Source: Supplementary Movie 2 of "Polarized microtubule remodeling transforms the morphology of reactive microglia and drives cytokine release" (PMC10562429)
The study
The authors culture primary microglia from newborn mouse brains, stimulate them with the bacterial product lipopolysaccharide (LPS), and examine their microtubules, shape and cytokine release.

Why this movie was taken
It is a nocodazole washout assay. Nocodazole (1 µM, 1 h) depolymerises microtubules; once it is washed out they can regrow. Live cells express MT+TIP-GFP, a fluorescent peptide that binds the growing plus ends of microtubules. Signal appears dark on a light background. Left panel: control. Right panel: treated with LPS for 16 h before the washout assay. Imaging starts immediately after washout, at 1 frame per second for a stated 5 min. Clock in mm:ss; scale bars 10 µm. The first and last frames show different cells, so the file seems to join more than one recording and the clock may restart; where the switch falls is unsure.

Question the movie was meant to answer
Where in the cell do growing microtubule ends appear after nocodazole is removed, and does this differ between control and LPS-treated microglia?

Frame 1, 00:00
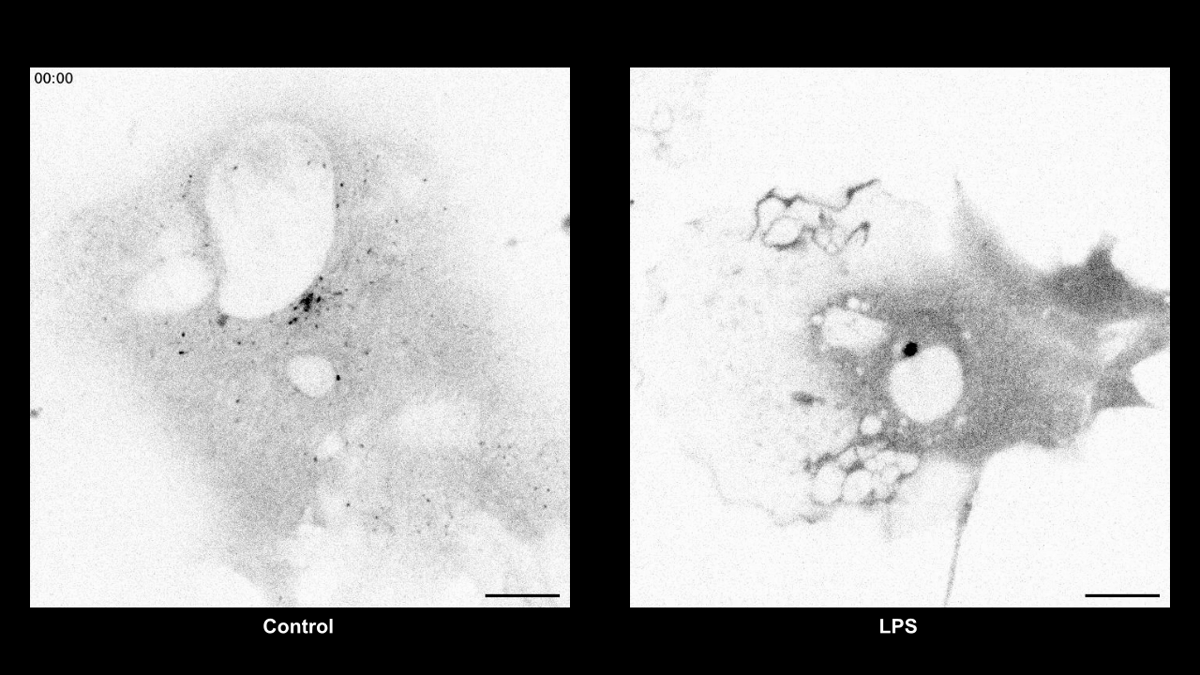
Microtubules grow and shrink mainly at their plus ends, while their minus ends usually start from γ-tubulin templates. Those templates may sit at the centrosome, which gives one radial array, or at dispersed sites such as Golgi membranes. Nocodazole binds free tubulin and collapses the network, so the first ends to regrow after washout reveal which sites can nucleate. MT+TIP-GFP reports those ends, probably by riding on EB proteins, and dissociates as the lattice behind them matures. The test is whether 16 h of LPS, a bacterial signal sensed through TLR4, changes where a microglial cell starts its microtubules.

Most reporter is still diffuse in both cells, so few ends are growing compared with an intact network. The control cell nevertheless carries a loose cluster of puncta beside its largest pale compartment, plus many single puncta scattered far into the cytoplasm. So many this early suggests dispersed starts already under way, or microtubule stubs that survived the drug. That compartment, about 17 by 25 µm and nearly as empty as the background, is more likely a vacuole than the nucleus. The LPS cell instead concentrates reporter in one compact focus, about 2 µm wide, against a round pale compartment about 10 µm across. That size would suit a nucleus, but it is as empty as nearby vacuoles. The focus could be a centrosome, though no centrosomal marker confirms it and an aggregate remains possible until ends are seen leaving it. The lacy outlines in its thin margin look like vacuoles or membrane folds, not growing ends.

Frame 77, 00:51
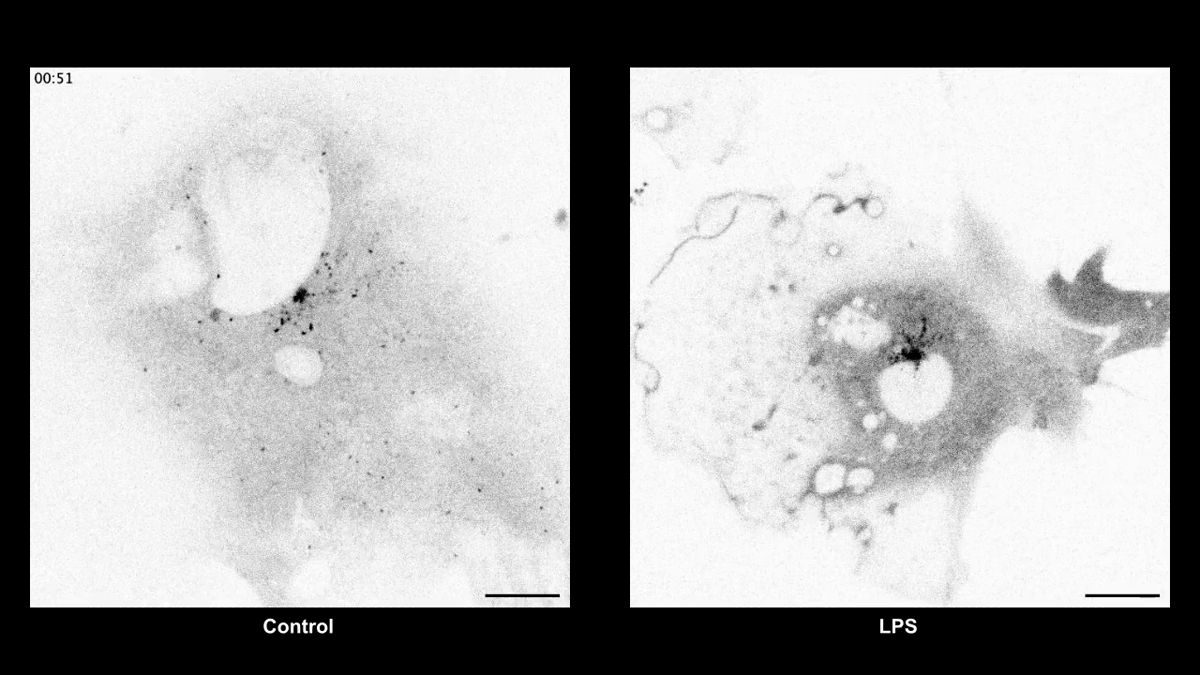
The LPS cell is now nucleating microtubules from its single focus, which makes a static aggregate unlikely. The compact spot roughens by about 00:16, sprouts short spikes by 00:35 and by 00:51 is a small aster, with strings of MT+TIP-GFP puncta reaching about 5 µm from it. That is roughly 0.1 µm/s, well below the roughly 0.3 µm/s of ends in this study's nocodazole-free microglia, as expected while the drug leaves and free tubulin recovers. The pale compartment becomes notched beside the focus, perhaps pressed by new microtubules or overlain by them. Few comparable puncta appear elsewhere in its dense cytoplasm, as expected if the centrosome dominates.

The control cell also has an active focus, now tighter: within 8 µm of it, growing ends run outward more often than inward (20 versus 6), at a similar 0.1 µm/s. More than 12 µm away their directions are mixed, and puncta were already there at the start. It therefore probably combines a centrosome-like site with dispersed sites or surviving stubs. Meanwhile the lacy outlines in the LPS cell's margin shift and its vacuoles become fewer, supporting ruffles and macropinosome-like compartments rather than microtubules.

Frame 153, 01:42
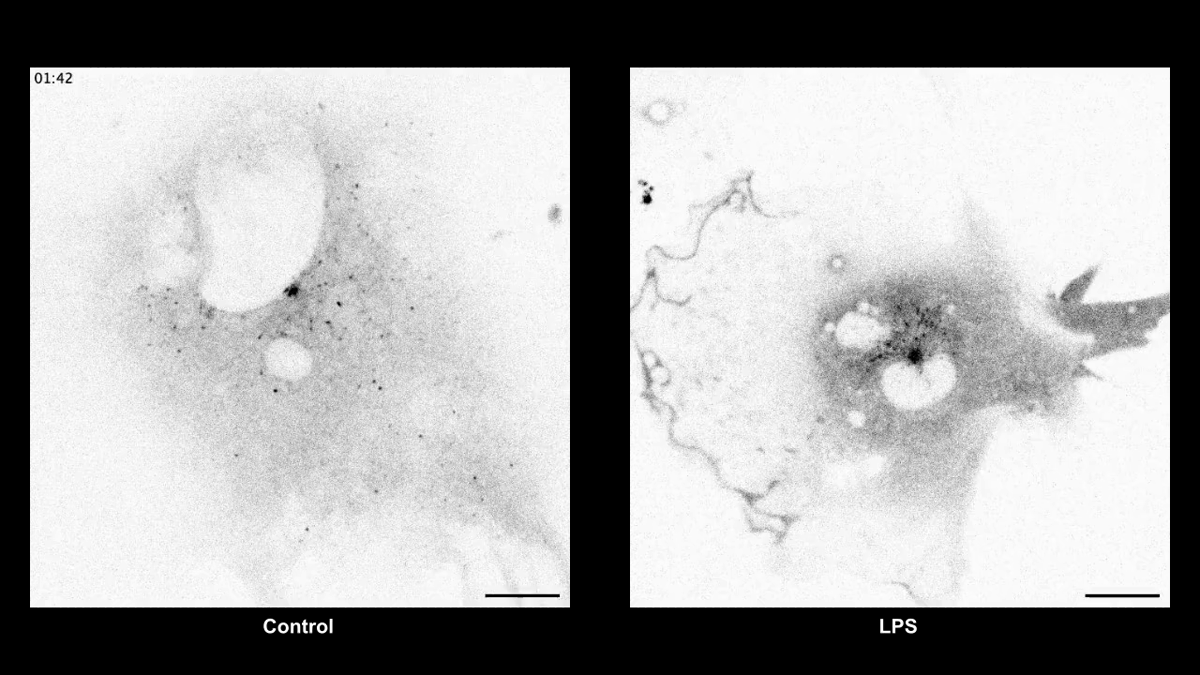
The LPS cell keeps launching microtubules from one site, and its aster becomes a broader spray of growing ends. The strings of MT+TIP-GFP break into separate puncta by about 01:07, and the leading ends advance from about 6–7 µm at 01:16 to about 9 µm by 01:42. Tracked ends run almost only outward, at about 0.1 µm/s, while the focus stays bright, consistent with repeated centrosomal nucleation. The front moves more slowly than single ends, so many probably stop or leave the focal plane before reaching it. The pale compartment beside the focus becomes more indented and its profile shrinks by about a third from the start, favouring real reshaping, perhaps by microtubule or motor forces, though focus may be shifting as nearby vacuoles blur away.

The control cell also keeps sending ends out of its compact focus: within 8 µm, 25 tracked runs go outward and 3 inward. Farther out, however, about a third of the clearly directed runs point back toward the focus, and some puncta lie nearly 40 µm away. At about 0.1 µm/s, ends leaving the focus after washout could have covered only about 10 µm, strengthening the case for dispersed start sites or surviving stubs. Folds reorganise along the LPS cell's margin without comets reaching them, so this ruffling is probably actin-driven.

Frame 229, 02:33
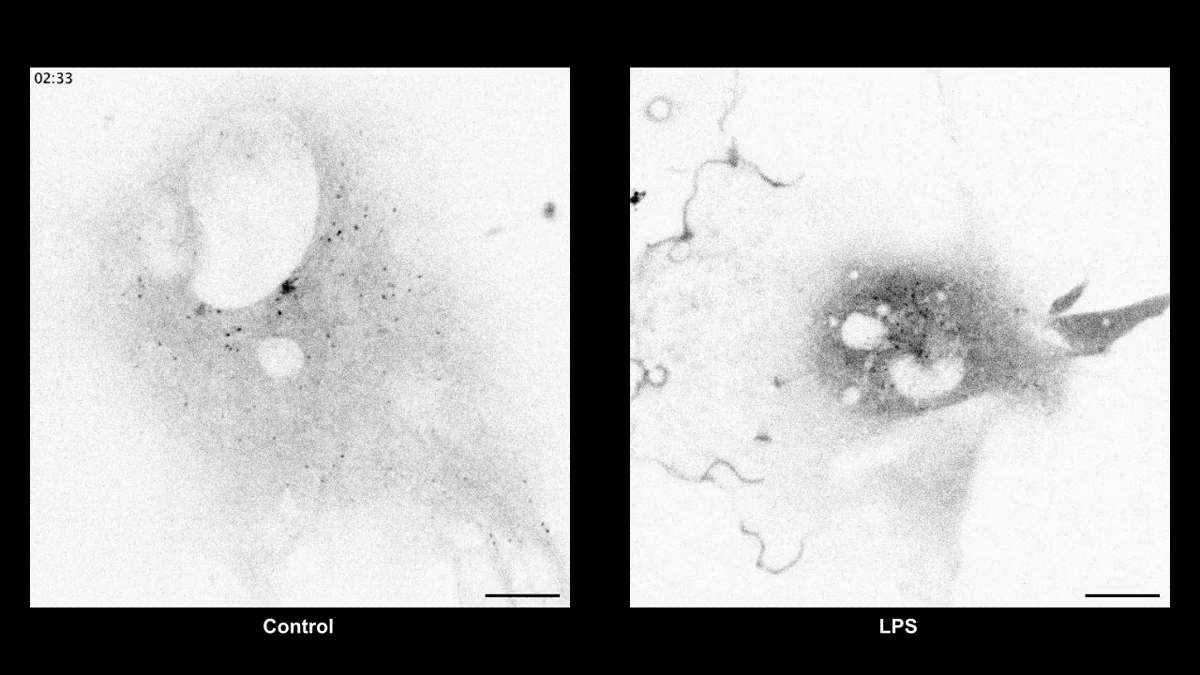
The LPS cell is shifting from a burst of microtubule starts to elongation away from the centrosome-like site. Its focus dims progressively after about 01:43 and loses its compact core by about 02:07, while the zone richest in MT+TIP-GFP puncta moves outward and reaches about 8–10 µm by 02:33, including around the flank of the pale compartment. Faint radial lines still converge on the notch around 02:17–02:25, so the site probably keeps anchoring microtubules as reporter moves to their growing ends. Slower nucleation or a focal shift could also dim it; bleaching alone is unlikely, since the surrounding cytoplasm stays dark.

The control cell keeps its compact focus, which still emits ends: 22 tracked runs within 8 µm go outward and only 2 inward. Beyond 12 µm, however, runs of both directions persist (55 outward, 27 inward), including in its distant process, so much of its growth does not belong to one radial array. Meanwhile the LPS cell's dense body draws in around the pale compartment, gaining a sharper lower edge, and its lacy margin simplifies into wavy folds, probably through actomyosin contraction and ruffling, though focal change may contribute.

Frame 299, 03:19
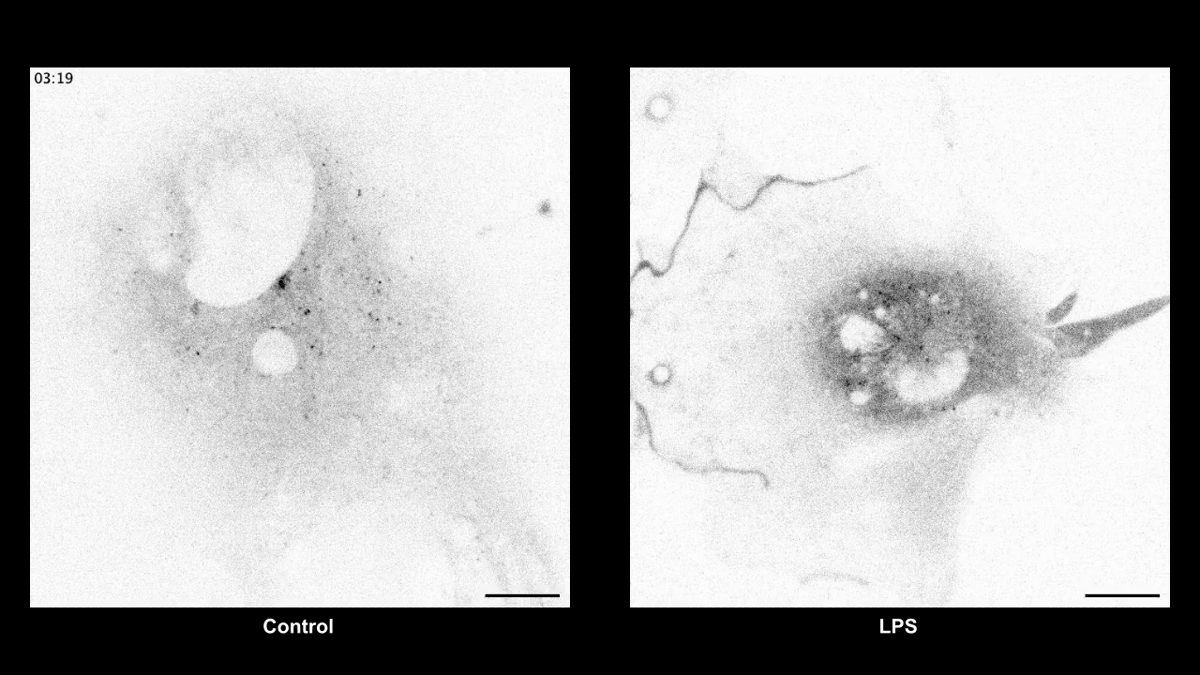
The LPS cell's microtubules are spreading from an aster into a wider network. Faint radial strands still converge on the notch of the pale compartment at about 02:41–02:57, but by 03:12 the origin is hard to pick out, while MT+TIP-GFP puncta occupy much of the dense cytoplasm, most densely 6–10 µm out. Growing ends have probably outnumbered those still near the centrosome-like site; free-tubulin depletion or a focal shift could also weaken it. Tracked ends still run outward, but some distant ones may now start elsewhere, since their origins cannot be traced.

The control cell keeps its compact focus and scattered puncta. Nearly all directed runs near the focus still go outward, but they are few, so this site feeds the cytoplasm without building a dense aster. Puncta in its distant process become sparse, perhaps through catastrophe, bleaching or loss of focus, so a stable, persistently growing distal network is not evident.

The LPS cell's lamella loses its internal lacy outlines as its marginal folds straighten and lengthen. No comet tracks are resolved out to that edge, so actin-driven ruffling remains likeliest.

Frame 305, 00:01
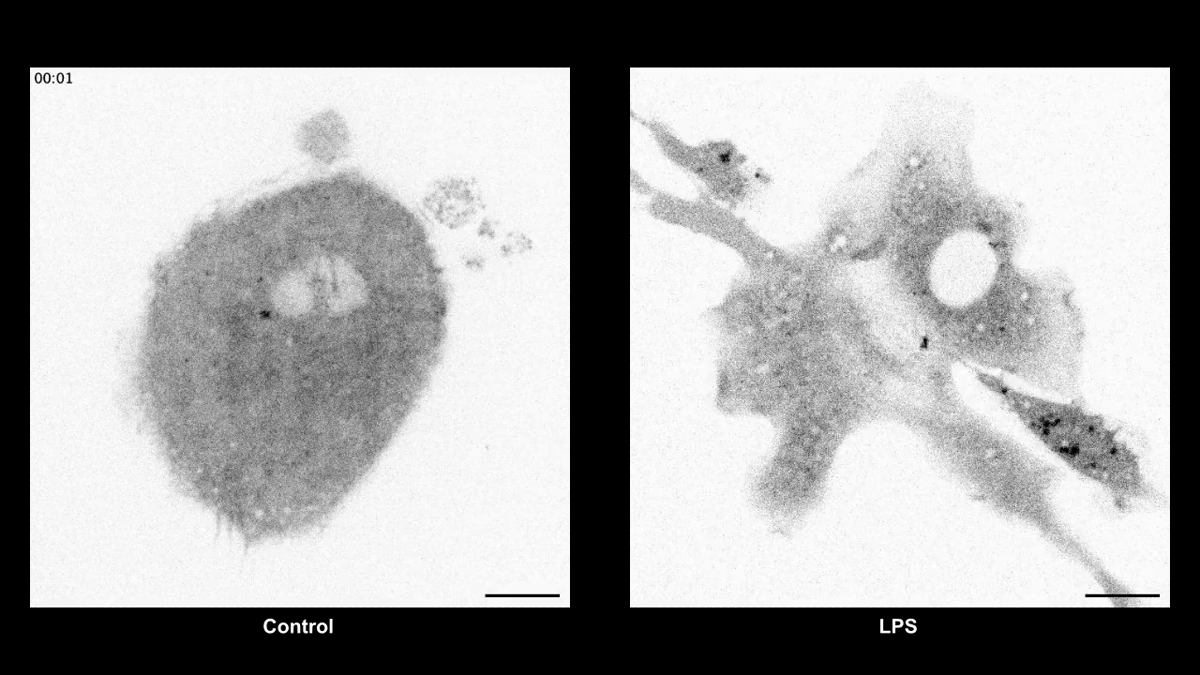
The washout clock has restarted on different cells, so nothing here continues the earlier pair's regrowth. Both cells are probably just escaping nocodazole: most MT+TIP-GFP is still diffuse, suggesting few growing ends to bind. The control cell already has one compact focus, about 2 µm across, beside a pale compartment divided into two lobes by a cleft, with only a few weaker puncta elsewhere. That fits a centrosome, and weakens any idea that unstimulated microglia lack a central start site; the test is whether ends soon appear away from it. The streaks in the cleft may be folds filled with cytoplasm, since almost no ends are growing yet.

The LPS cell also holds a single small focus, beside a greyish oval that may be its nucleus; the emptier round compartment is probably a vacuole. No aster surrounds it yet, so an aggregate remains possible. The dark clumps in the neighbouring spindly cell bodies could be aggregates.

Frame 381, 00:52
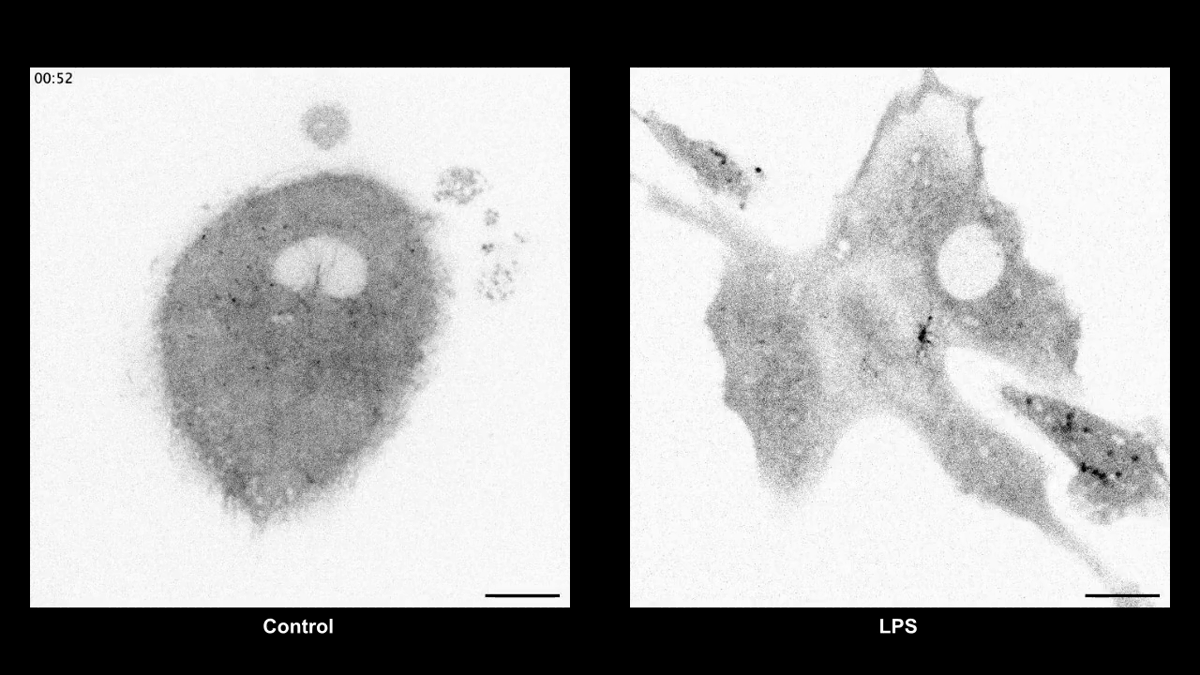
The two cells now diverge in where growing ends appear. In the LPS cell, microtubules are starting from the single focus: it lengthens by about 00:17, bears short spikes by 00:26, and by 00:52 is a small aster reaching 3–4 µm. That rules against an inert aggregate and supports a centrosome-like site. Its reach is shorter than in the first LPS cell, perhaps because nocodazole is still leaving. A faint cluster of puncta roughly 8 µm away, visible within the first 15 s and before any spikes, may mark a weaker second site.

The control cell builds no aster. Its focus fans out into a few puncta by 00:17 and is gone by 00:26, while MT+TIP-GFP puncta multiply across the cytoplasm, from about 12 to about 32 at a time within 20 s. These ends run at about 0.13 µm/s, so those leaving the focus could cover only 2–3 µm in that time, yet some puncta lie over 15 µm away; dispersed sites or surviving stubs are likelier. In other work, homeostatic microglia nucleate at Golgi outposts (PMC13137944), which could serve here. The pale compartment also changes outline, so a focal shift may have hidden the focus and revealed some puncta.

The LPS cell's lamella sharpens into a ruffled rim without visible comets, probably through actin.

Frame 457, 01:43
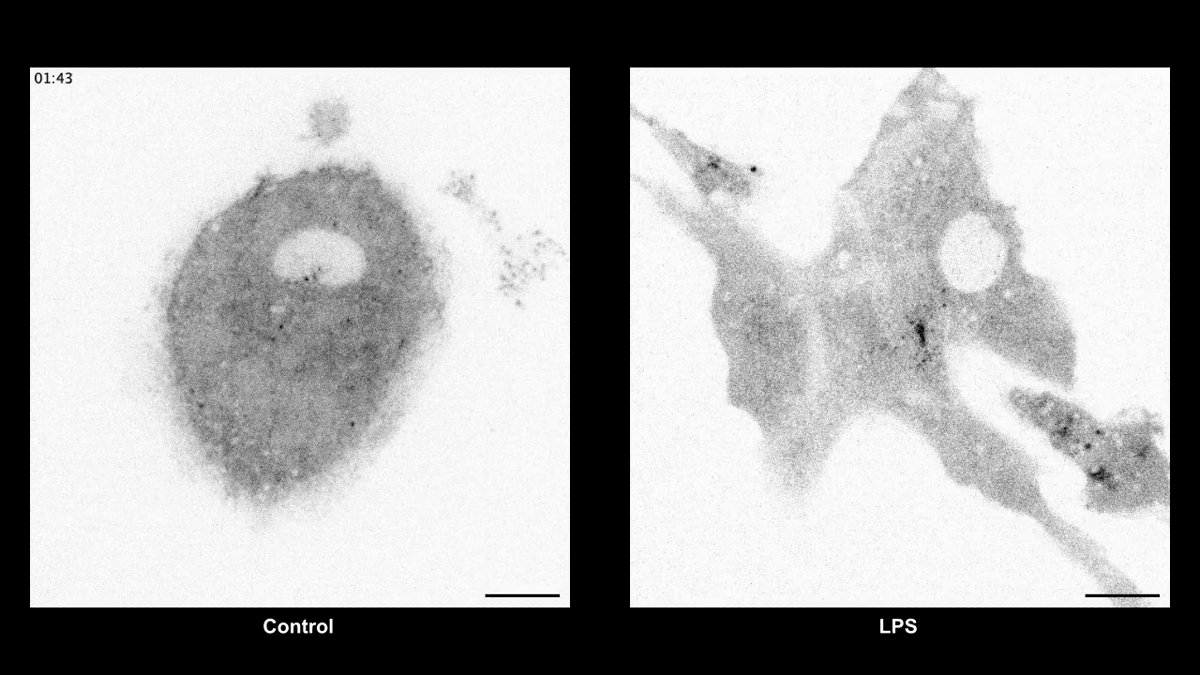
The two cells still use different patterns of microtubule growth. In the LPS cell, the centrosome-like site remains dominant: its aster thickens and roughens through 01:17, then becomes an elongated bright core by 01:43, with smaller MT+TIP-GFP puncta up to about 6 µm away. The reach has nearly doubled since 00:52, but at about 0.05 µm/s it lags the 0.1 µm/s or so of single ends, so new starts continue while many ends stop early, through catastrophes, or leave focus. The weaker cluster nearby persists to about 01:17, then merges into this halo, so a separate second site is no longer distinguishable.

The control cell still forms no aster. Its puncta make directed runs of about 1 µm over 7 s, at about 0.14 µm/s, and reach the periphery, which marks brief growth episodes rather than fixed aggregates. Many lie beneath the pale compartment among small vesicles, where Golgi membranes could nucleate them, though no Golgi marker tests this. A few puncta at that compartment's notch by 01:43 may be a weak centrosome.

The LPS cell's ruffled front folds inward and its clear area fills, probably through actin remodelling.

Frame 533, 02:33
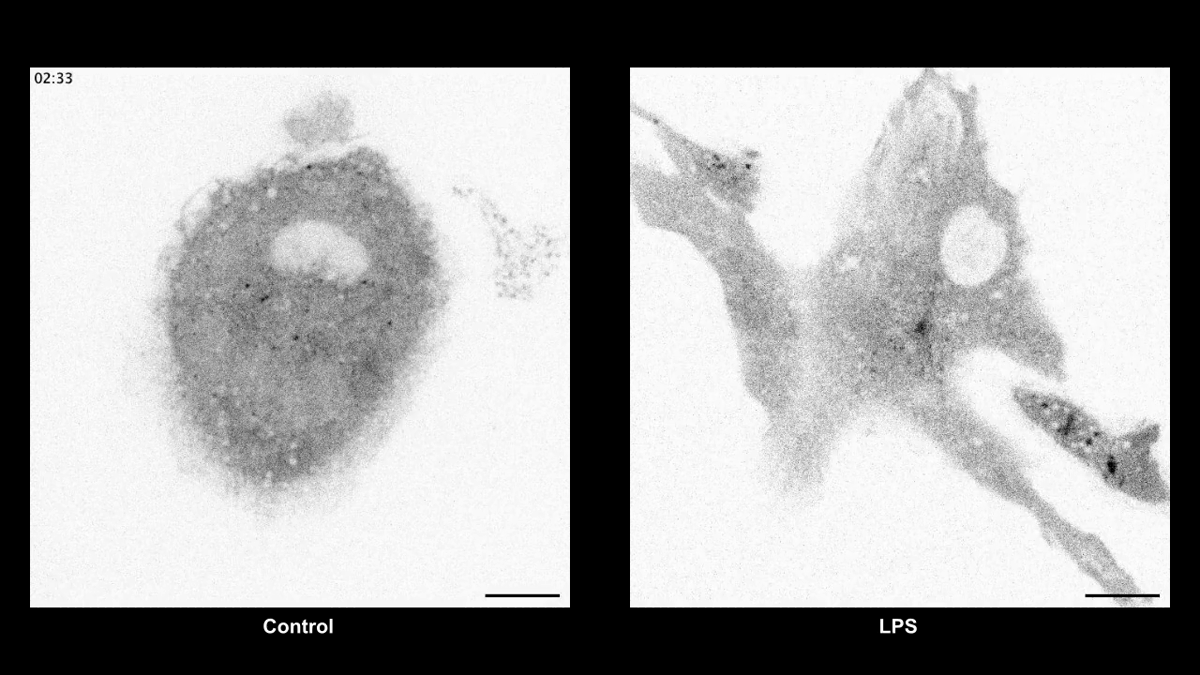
The LPS cell's microtubules are moving from a tight burst of starts to outward growth, as in the first LPS cell. Its elongated core tightens into a star by about 01:59, while separate MT+TIP-GFP puncta spread to roughly 8–9 µm. By 02:33 the core is fainter and thin strands still converge on it. The site therefore probably stays anchored as reporter moves to distant growing ends, though slower nucleation or focal shift could also dim it. This weakens the earlier idea that catastrophes were limiting reach.

The control cell still builds no aster. Its puncta shift between samples, and several gather below the pale compartment around 02:08, with more along its lower edge later. Perinuclear Golgi-type nucleation remains possible, but stubs are not excluded.

The LPS cell's side lobe narrows as its adjoining arm broadens, without clear comets there, so this is probably actomyosin-driven. Small vacuoles and folds along the control cell's margin suggest membrane ruffling and perhaps macropinocytosis.

